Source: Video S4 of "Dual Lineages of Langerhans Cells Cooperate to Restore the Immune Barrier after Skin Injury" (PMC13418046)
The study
The authors make a 1-mm full-thickness punch wound on the dorsal ear skin of mice, image the living, anaesthetised animals by multiphoton microscopy over hours to weeks, and ask how the network of Langerhans cells (LCs, the main immune cells of the epidermis) is re-established after injury.

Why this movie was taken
It follows LCs inside the wound epidermis 7 days post-wound induction (PWI), as a zoomed-in part of a wider time-lapse. LCs carry the Lang-EGFP reporter, which fills the cytoplasm (green); no other marker is shown. The line probably also carries K14-H2B-mCherry (epithelial nuclei), not displayed here. No drug treatment is mentioned. Single panel, x-y view; the printed clock runs from 0 h to 5 h. The methods give z stacks in 2 µm steps every 4 min, though the 109 frames in the file do not match that interval exactly. Scale bar 10 µm.

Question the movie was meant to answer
What do individual LCs in the wound epidermis do over 5 h at day 7, in position, shape and number?

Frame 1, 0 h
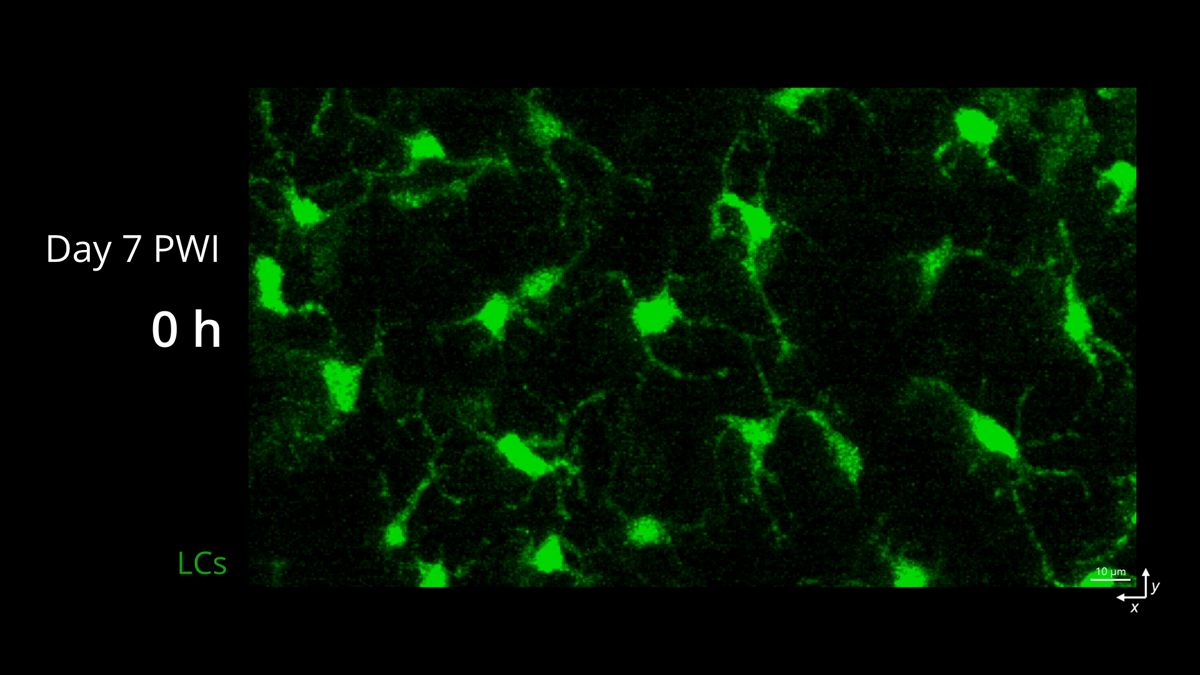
Langerhans cells are the resident macrophage-lineage, antigen-presenting cells of the epidermis. In intact skin they sit among keratinocytes, held partly by E-cadherin, and thread dendrites between them to sample antigen. The network is normally long-lived and evenly spaced, maintained by occasional local division, and activated cells can leave for lymph nodes (PMC5799717). A full-thickness punch removes the epidermis together with its Langerhans cells. Keratinocytes, unlabelled here and occupying the dark spaces, must re-cover the gap, and Langerhans cells must repopulate it by moving in from the edge, dividing in place, or arising from recruited precursors. The movie tests which behaviours individual cells show over 5 h.

At day 7 this patch of wound epidermis, roughly 130–340 µm inside the wound margin, already holds about twenty-five Langerhans cells, counting those cut by the field edge, mostly spaced apart. In the wider movie from which this zoom is taken, density is about 1,000 per mm² both inside and outside the wound, so repopulation in number is far advanced. Their shapes are mixed: some send several long, branched dendrites toward neighbours, while others are compact with few processes, like the blunt-bodied cell on the side facing the wound interior. Such cells could be moving, immature or preparing to divide; a single frame cannot tell. Two bodies lie almost touching nearby, possibly recent daughters or simply neighbours. Fainter cells may lie out of focus or express less EGFP.

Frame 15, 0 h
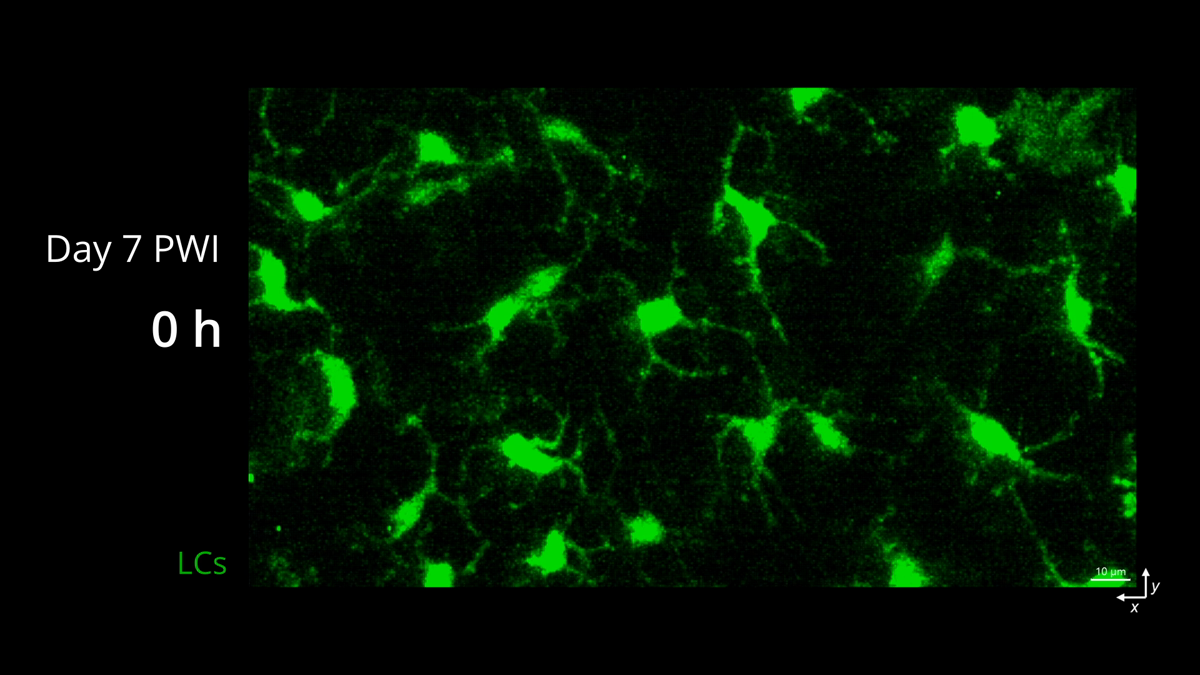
The Langerhans cells mostly hold their positions within this first hour while reshaping their bodies and dendrites, and a few begin to shift. The blunt cell loses its process toward the wider gap and spreads into a crescent, its two arms curving around a faintly labelled rounded area. It may be wrapping a keratinocyte or another unlabelled structure, with the haze being its own thin cytoplasm or out-of-focus signal. This spreading argues against rounding up for mitosis now.

Two cells move their bodies along processes they had already laid down. Below the crescent, a small body at the end of a long process moves about 7 µm along it and becomes spindle-shaped, while the branched tip stays extended. On the far side of the field, a long spindle moves about 8 µm toward its triangular, branched neighbour, shortening from about 21 to 15 µm as the body gathers near that neighbour. Both suggest dendrite-guided movement, probably with actomyosin pulling the cell body forward between keratinocytes, although body signal entering the focal plane could contribute.

The nearby pair now overlaps as its lower cell elongates; they do not separate, so their kinship remains unresolved. No division or loss is evident.

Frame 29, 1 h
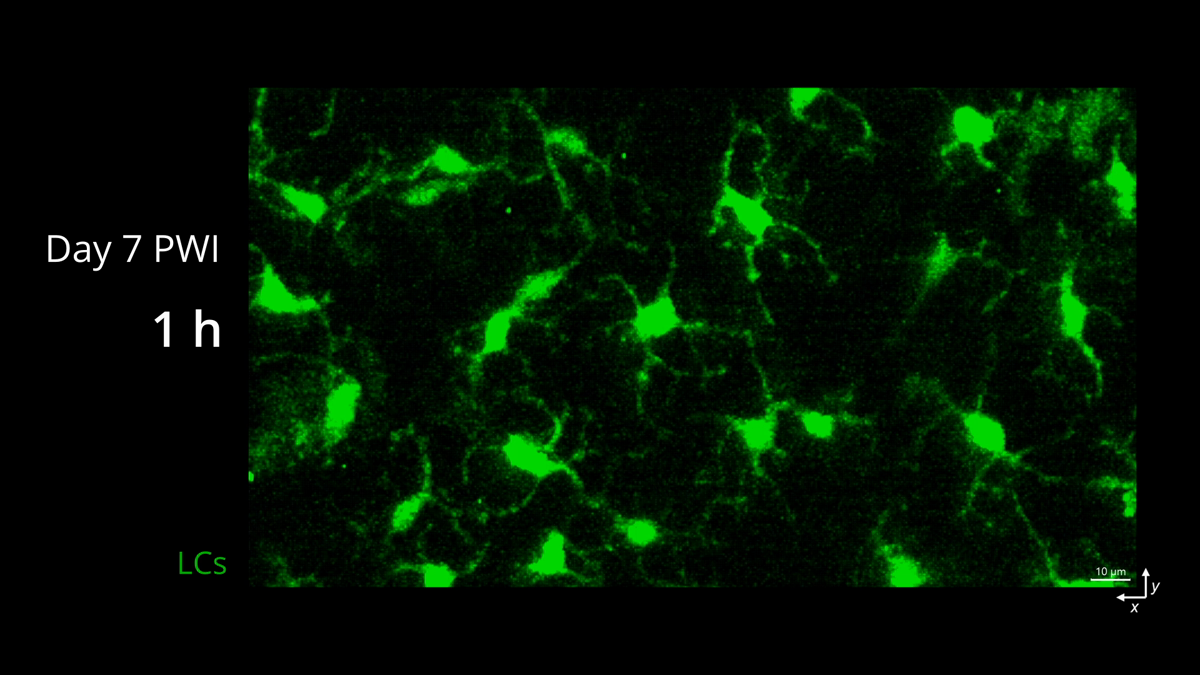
The Langerhans cells keep their number and overall spacing while remodelling dendrites and making short body shifts, so the network is settled but not static. The crescent-shaped cell pulls in both arms and compacts into an oval, moving about 5 µm toward its lower arm. The surrounding haze remains, now visible on both sides, which weakens my wrapping idea and makes out-of-focus or thin cytoplasm likelier. Compaction alone does not indicate mitosis.

Along the upper side of the wide gap, a cell slides its body a similar distance along an already extended process and becomes spindle-shaped, a second example suggesting dendrite-guided movement. The overlapping pair narrows to a thin neck as the lower cell withdraws its sideways process and extends one downward; this fits two adhering cells shifting apart, but does not establish division. Elsewhere, the faint cell's long dendrite toward its neighbour shortens or leaves focus, so such contacts may be temporary.

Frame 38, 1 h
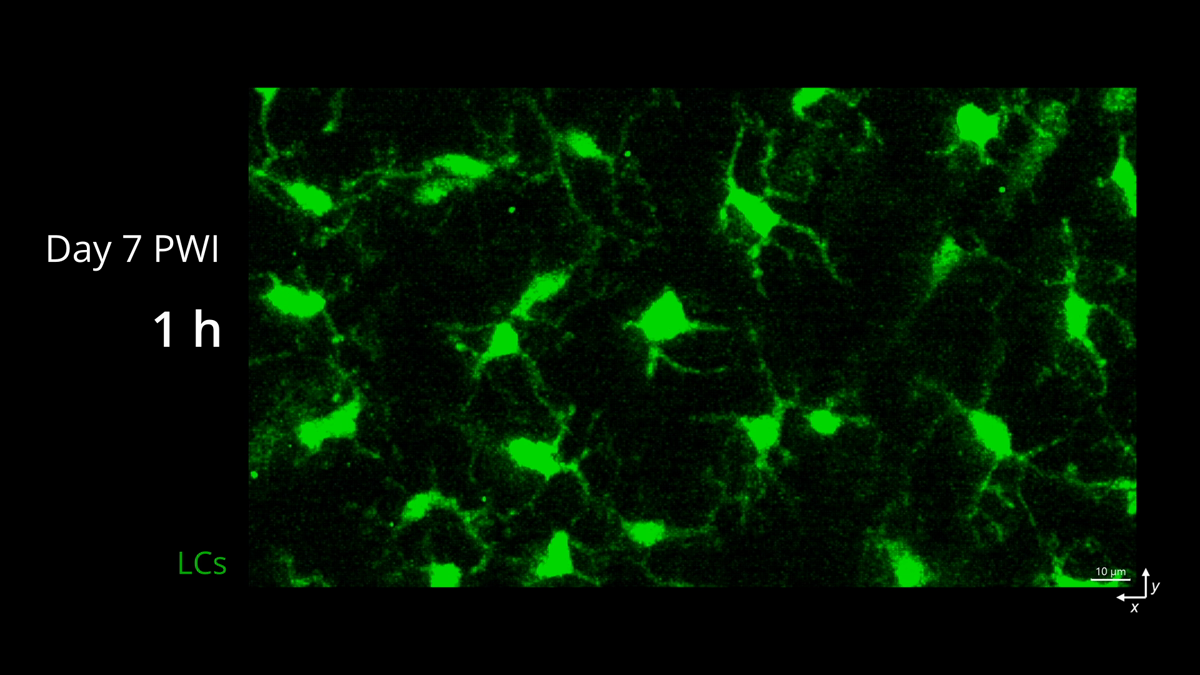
The Langerhans cells keep their number and spacing, but individual cells now change in opposite directions. The central cell between the adhering pair and the close neighbours below gives up dendrites and its body broadens, its projected area growing by about a third; a few short processes and one long, thin, curved one remain. It probably draws cytoplasm back from its arms. This could precede mitosis or a move, though more of the body entering focus could add to it; it is still angular, so not yet rounded.

The lower cell of the pair does the reverse: it turns from a spindle into a branched cell with dendrites to both sides, while its link to its partner thins to a strand. It seems to be settling into its own sampling territory, with no division seen.

The former crescent cell pushes out a blunt lobe from its lower end and fills it with cytoplasm, so its compaction was a pause in reshaping. Its upper neighbour keeps a thin, beaded dendrite reaching toward it, possibly in contact.

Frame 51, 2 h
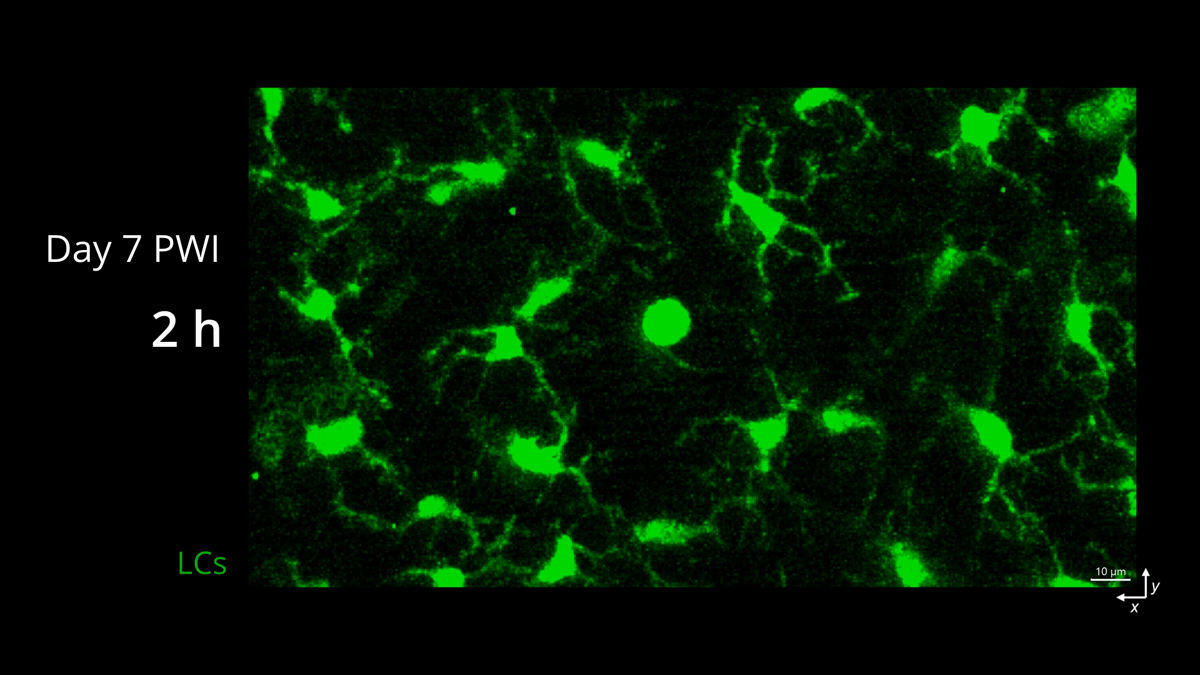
The central Langerhans cell is very probably entering mitosis. It withdraws its remaining dendrites one by one, loses its corners and becomes a smooth sphere about 12 µm across, keeping its place and a single thin process. This bears out the earlier suspicion of mitosis and makes a move unlikely. In other animal cells, mitotic rounding comes from a tightening actomyosin cortex, rising internal pressure and weakened adhesion to matrix, while grip on neighbouring cells can even strengthen (PMC10104879); the latter could help hold a rounded cell among keratinocytes, but adhesion is not reported here. The cell is bright and unblebbed, which argues against apoptosis, but without a chromatin signal only a split into two will prove division.

The other cells stay branched or remodel. The former crescent cell's upper neighbour shrinks its broad body, shifts it about 6 µm toward the wider gap and grows short dendrites all round, probably moving cytoplasm into its arms to sample more territory. The lower cell of the adhering pair lengthens its dendrites yet still touches its partner.

At the edge nearest the wound margin, a dim body without dendrites shortens from a streak of about 24 µm to about 15 µm, then elongates toward and merges with another dim body at the field corner. It could be a recruited precursor, another leukocyte, or a Langerhans cell in another plane. No clear change in number is evident among the dendritic cells.

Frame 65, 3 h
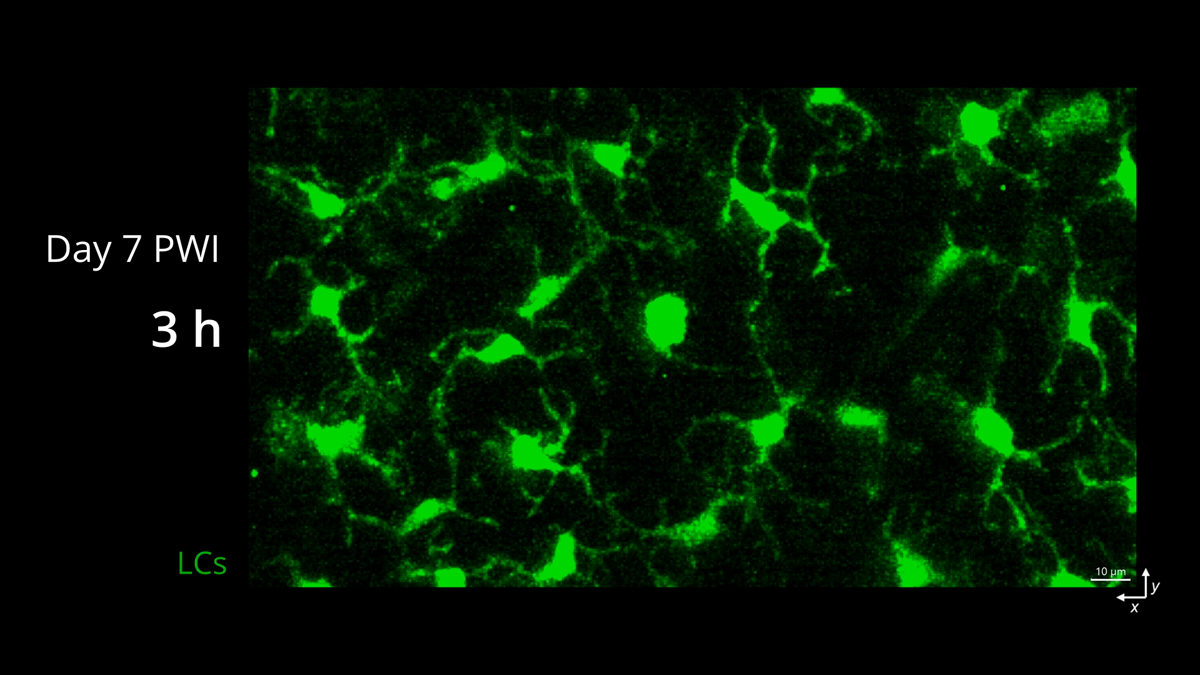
The central Langerhans cell now appears to be dividing, which strengthens the mitosis reading. Its sphere lengthens from about 12 to 15 µm within roughly a quarter of an hour and gains a shallow waist, fitting spindle elongation followed by an actomyosin furrow. The waist then fills out again, leaving a lumpy oval about 14 µm long with its thin process. Two daughters may be pressed together or partly overlapping in depth, but furrow regression is also possible. The cell's EGFP signal is saturated, so a boundary between two daughters would not show inside it; with no gap and no nuclear signal, completed cytokinesis is not yet shown.

The adhering pair finally parts: the lower cell flattens into a spindle and a dark gap opens between the bodies. It extends one dendrite down to the vicinity of a small neighbour, while its older downward arm thins, so it is probably redistributing its sampling reach. Near the bottom, a dim cell shifts its body roughly 9 µm along its process toward a neighbour, another case resembling dendrite-guided movement. The remaining network holds its spacing.

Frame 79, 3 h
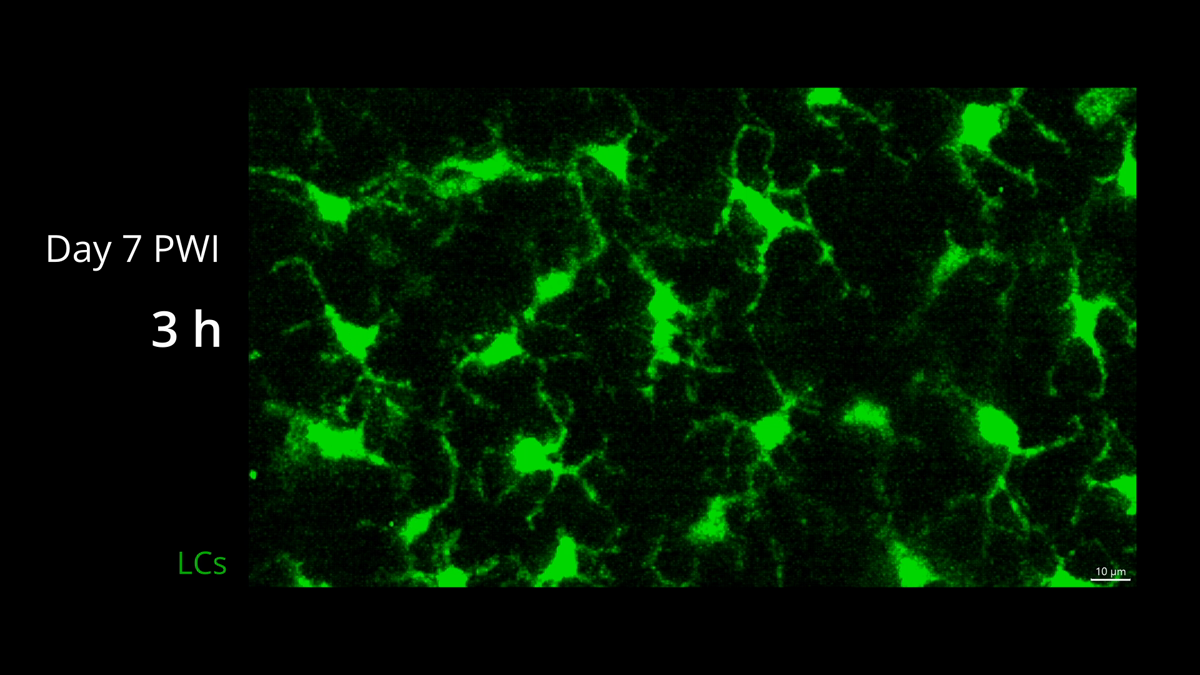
The central Langerhans cell now seems to be leaving mitosis. Its smooth oval becomes angular, then stretches to about 20 µm as two lobes joined at a waist, with short dendrites emerging all along it and a longer one reaching toward its upper neighbour. Two daughters re-spreading while still attached or pressed together would explain this, probably as cortical tension relaxes and adhesion returns. A single cell after a failed furrow remains possible, since no gap separates the lobes.

Beyond the recently parted pair, another cell gives the clearest dendrite-guided movement so far: one dendrite thickens, the body flows into it and elongates, then the rear narrows to a thin trailing process. The body advances about 11 µm without rounding, so division is unlikely.

The parted pair stays distinct, though thin processes again bridge or nearly touch. The downward arm I gave to its lower cell now stands separate and rooted in the small neighbour, so at least part of it belonged there.

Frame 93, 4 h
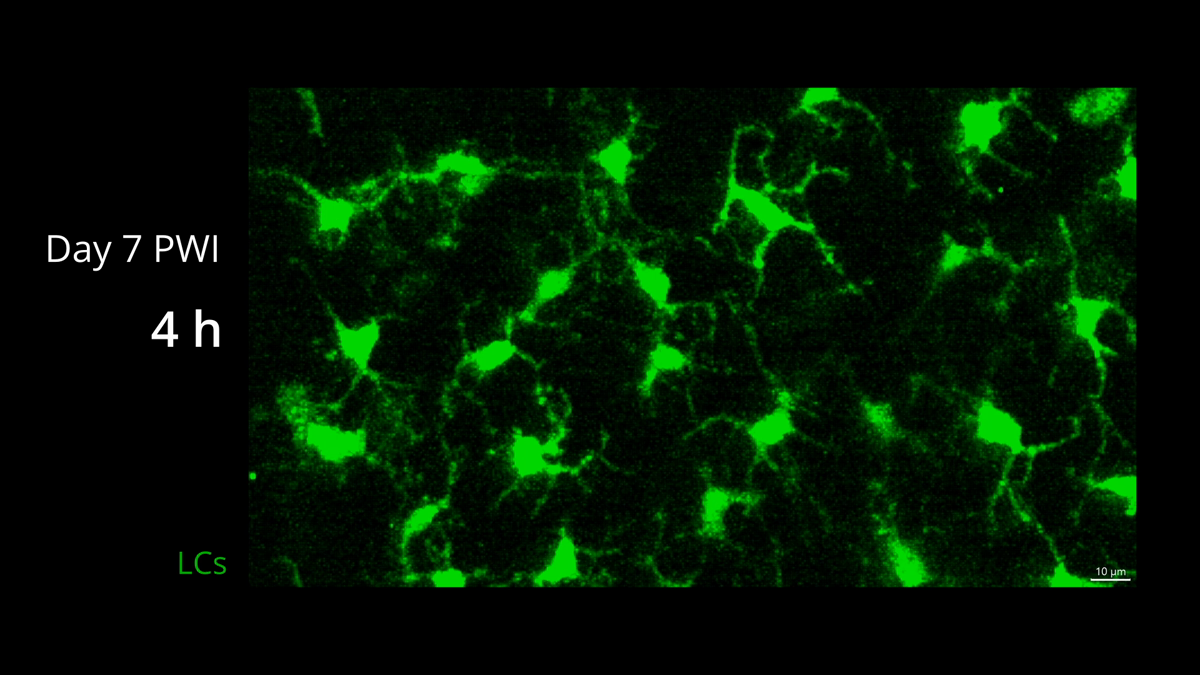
The central Langerhans cell completes its division into two daughters, so local proliferation is adding a cell to the wound network. The waist between its lobes narrows first, then a dark gap opens, and the bodies move from about 12 to 19 µm apart, centre to centre. Their lasting separation makes a failed furrow very unlikely, though faint signal between them could be a remnant bridge or touching dendrites. They probably part by crawling as they regain adhesion to keratinocytes. The upper daughter keeps the long dendrite toward its neighbours, while the lower bears a short downward process, so both resume dendritic form soon after mitosis and could sample adjoining territories.

The earlier parted pair stays over 20 µm apart, yet the lower cell sends a process up to its partner, so parted cells can renew contact. Beneath it, a neighbour's upward dendrite becomes beaded, probably remodelling or partly leaving focus. Along the upper side of the wide gap, the cell that had slid away along its process reverses by about 6 µm, so this movement need not be committed to one direction. Toward the wound margin, one cell advances its body into view from the field edge, while a dim cell near the gap there shrinks and fades, which may mean it is moving in depth; loss is not shown.

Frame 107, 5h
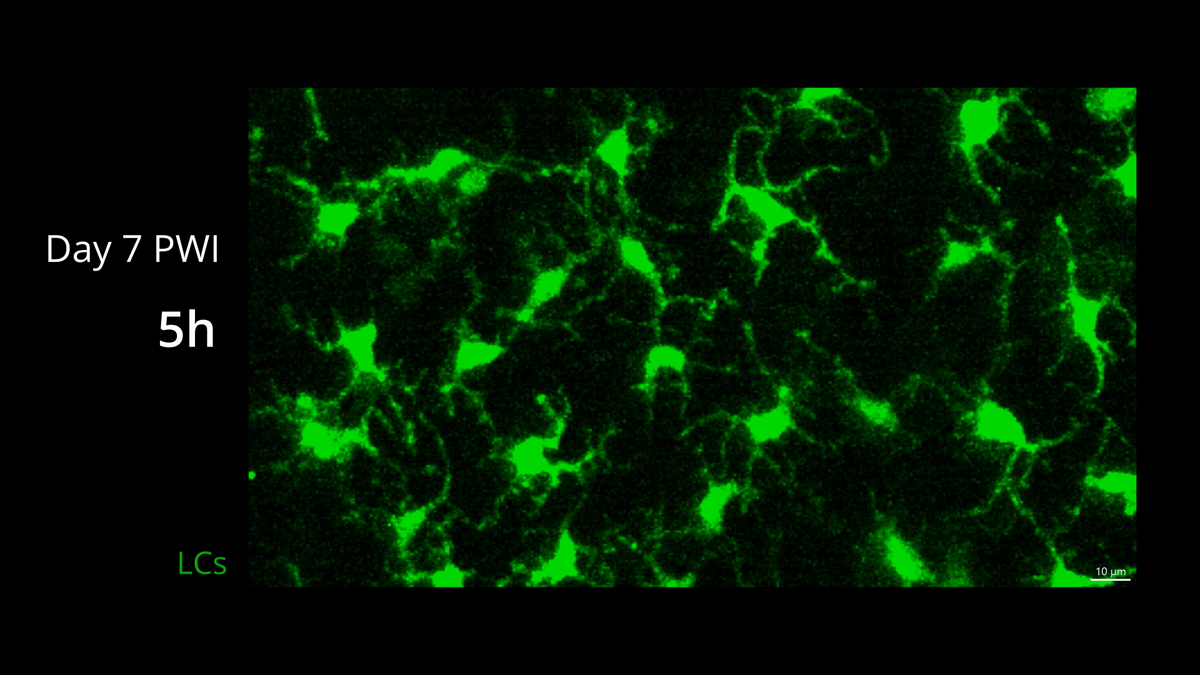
The two daughter Langerhans cells keep spreading apart and rebuild dendrites, so one mother has become two separately positioned cells, a net gain of one for the wound network. The upper daughter elongates and moves about 8 µm away from its sister, leaving a process that trails back toward her and sprouts a branched side arm. The lower daughter stays put and arches over two short downward processes. Their bodies are now about 26 µm apart, up from 19, though the trailing process may still touch the sister, so parting need not mean losing contact.

The earlier parted pair also loosens. Its lower cell first withdraws the long dendrite that reached the neighbour below, then its upward processes, and shifts about 4 µm away as a compact triangle. Its contacts were therefore temporary, and it is probably reorienting. The reversing cell above the wide gap backs up a further 6 µm or so, its body stretched along the process that links it toward its neighbour.

On the side facing the wound interior, Langerhans cells extend several fine dendrites into the space between them, probably improving coverage there. The dim cells beside the gap nearer the wound margin persist and brighten, favouring movement in depth over loss. Over 5 h, one division and local repositioning are visible, with no clear death.

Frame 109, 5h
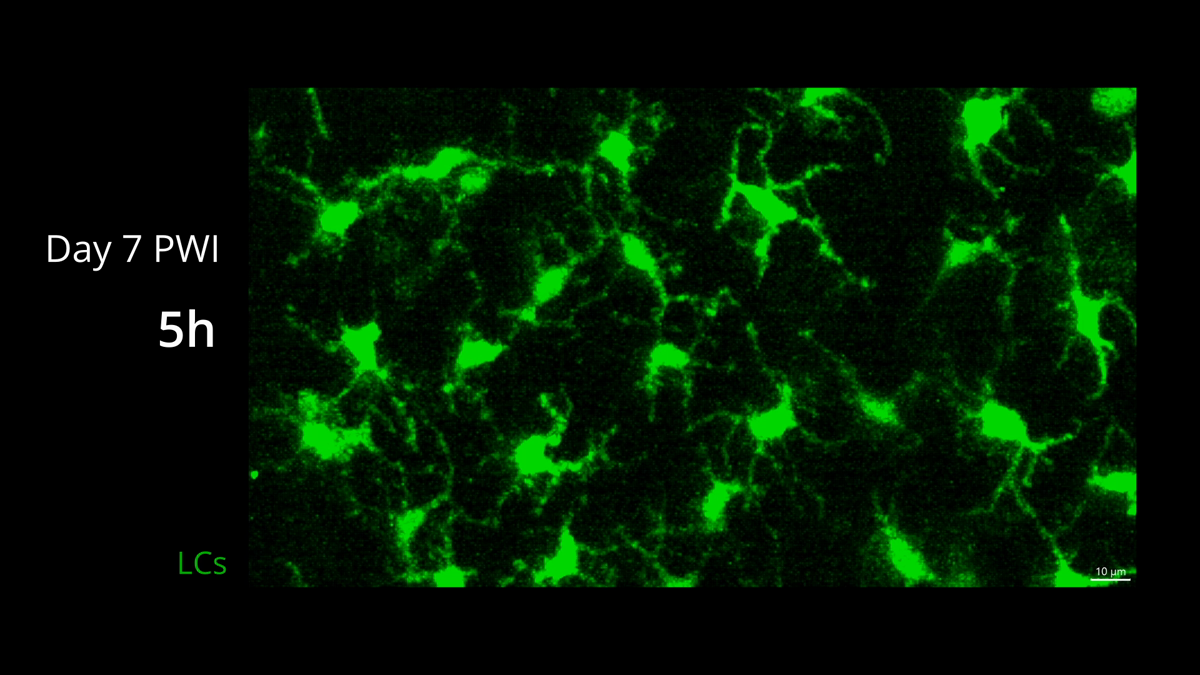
The Langerhans cells hold their positions over these last few minutes, with only fine dendrite changes, so body movement is slow on this timescale while dendrite tips remain active. The two daughters stay about 26 µm apart. The upper one keeps its trailing process and branched side arm, and the lower one flattens its arch slightly into a more compact body with short downward processes. Faint signal still runs between them, so contact may persist. The dim cell near the lower edge shows its upward dendrite more clearly, through either extension or a small focus shift.

At day 7 the wound network therefore appears to add cells by local division and spread them by dendrite-led shifts, some of which carry a body tens of micrometres while others are undone within hours. One division in 5 h cannot show how much proliferation contributes compared with migration or recruitment.

